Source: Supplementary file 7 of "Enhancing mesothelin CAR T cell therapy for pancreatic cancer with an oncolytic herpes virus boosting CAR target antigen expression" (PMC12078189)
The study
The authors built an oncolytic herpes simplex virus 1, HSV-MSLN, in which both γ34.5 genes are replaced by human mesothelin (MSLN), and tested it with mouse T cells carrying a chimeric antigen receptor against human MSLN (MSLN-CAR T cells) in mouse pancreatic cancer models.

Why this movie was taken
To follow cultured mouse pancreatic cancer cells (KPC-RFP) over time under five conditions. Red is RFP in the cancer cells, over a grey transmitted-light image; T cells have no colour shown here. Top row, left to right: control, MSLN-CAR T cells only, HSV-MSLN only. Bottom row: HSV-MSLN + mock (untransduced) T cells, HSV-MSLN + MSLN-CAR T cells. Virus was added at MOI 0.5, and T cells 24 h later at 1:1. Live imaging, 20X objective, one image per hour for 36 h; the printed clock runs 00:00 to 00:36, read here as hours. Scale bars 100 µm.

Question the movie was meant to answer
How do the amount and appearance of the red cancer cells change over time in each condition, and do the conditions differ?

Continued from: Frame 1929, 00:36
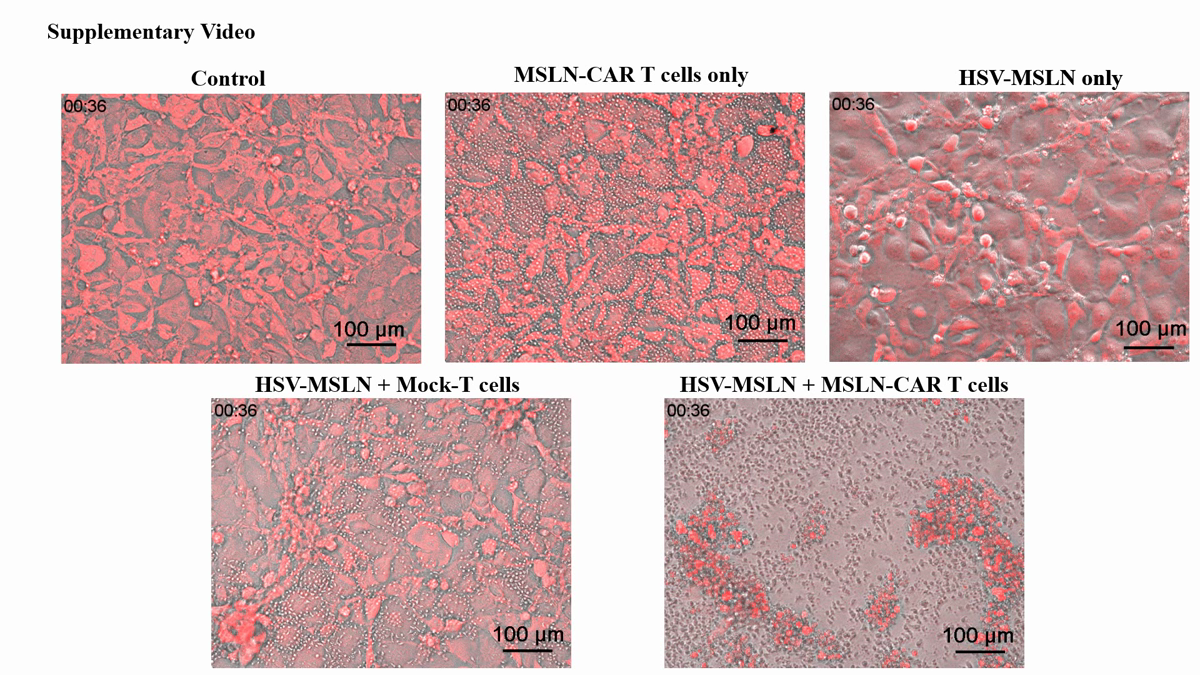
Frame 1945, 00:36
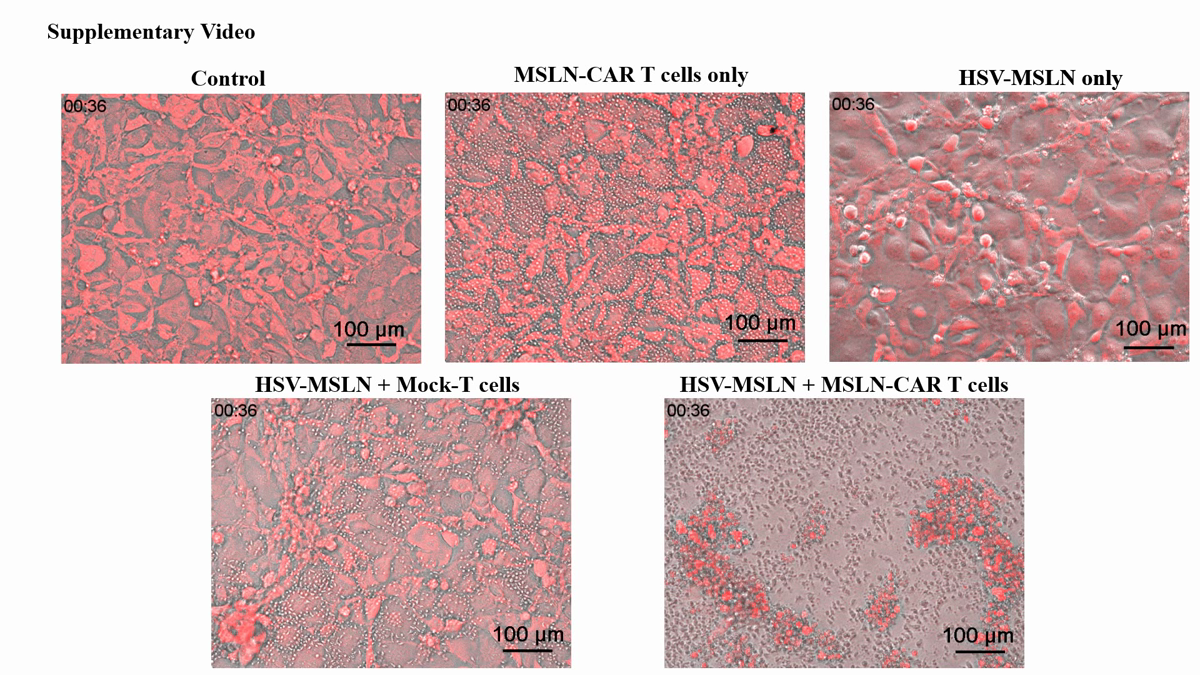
The cells show no further change here, because all five wells are now held at 36 hours; this says nothing about whether killing has stopped.

Side by side, the endpoints show that tumour-layer collapse needs both virus and CAR T cells. Broad, RFP-positive tumour cells remain attached in the untreated, CAR T-only, virus-only and virus plus mock T-cell wells, with patchy damage in the last two. RFP-bright cells fill about 53% of the field in both virus-free wells, 30% with virus alone and 27% with mock T cells, but only 9% with virus plus CAR T cells, where rounded bodies lie in clumps, surrounded by T cells on otherwise cleared ground. A shortage of T cells can't explain the CAR T-only result, because that well carries a denser carpet than the combination. This is the pattern expected if infection supplies the mesothelin that the CAR recognises. The clumps still hold RFP, so the movie establishes loss of the attached layer more firmly than death of every tumour cell; a viability dye or regrowth test would settle that. One field per condition also cannot show how reproducible the difference is.

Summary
RFP-labelled pancreatic cancer cells grow as attached sheets. HSV-MSLN is designed to make infected cells display human mesothelin, which CAR T cells can recognise and attack; mesothelin itself is not labelled here. Each well plays in turn, 00:00 to 00:36. Untreated cells rearrange into a crowded sheet that gains RFP throughout while shedding some small round bodies. CAR T cells alone stay small and without large clusters while the tumour layer gains RFP-bright area, fastest between about 9 and 17 hours. Virus alone has some rounded cells from the start, at least one of them dividing, and clear damage accumulates only after about 26 hours; much of the layer persists. Virus plus mock T cells has a few growing clumps, two already visible at the start, with broad cells surviving between them. Virus plus CAR T cells breaks the layer up from about 5 hours, and many tumour cells are separate spheres by 7 hours. Only scattered spread cells remain by 25 to 27 hours, and none is clear at 36 hours. Mesothelin-triggered CAR killing, probably through perforin and granzymes, best explains this.

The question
The conditions differ clearly in appearance, but the movie only partly answers how much tumour remains alive. From 00:00 to 00:36, RFP-bright area (one fixed brightness cut-off) goes from 37 to 53% of the field in the control, 27 to 53% with CAR T cells alone, 21 to 30% with virus alone, 26 to 27% with mock T cells, and 20 to 9% with virus plus CAR T cells. The virus-only and mock T-cell wells first rise to about 35% near 22 hours, then fall. Only virus plus CAR T cells loses the attached layer and ends well below its start; its 00:00, 00:11 and 00:36 frames show the sequence, with rounding first and RFP loss mainly after about 11 hours. Different starting densities, focus shifts, retained RFP and one field per condition prevent a firm count of killing.

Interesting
First, CAR T cells plus virus clear nearly the whole attached layer, although MOI 0.5 predicts about 40% of cells infected in the first round. Viral spread or bystander killing could explain this. I am confident of the clearance, not the mechanism. Mixing infected cells with differently labelled, uninfected cells, with replication blocked or allowed, would separate them.

Second, rounded tumour bodies and T cells gather into RFP-bright clumps that merge into bands. T-cell adhesion or simple aggregation of detached cells could build them, and they might shelter survivors. The clumping is clear; survival is speculative. Tracking labelled T cells, adding viability and caspase dyes, and replating the clumps would test this.

Third, RFP falls after about 22 to 24 hours in both infected wells without CAR T cells, but not in the two virus-free wells. Infected cells may die, or stop making RFP: without γ34.5, PKR can halt protein synthesis (PMC4786305), and HSV-1's host-shutoff enzyme degrades cellular mRNA (PMC9327678). Brightening of the transmitted-light image could add to the apparent fall, so I hold this with moderate confidence. Raw RFP intensities in cells stained for viral antigen would separate dimming from loss. Broad, pale cells are less telling, because the untreated sheet has them too.

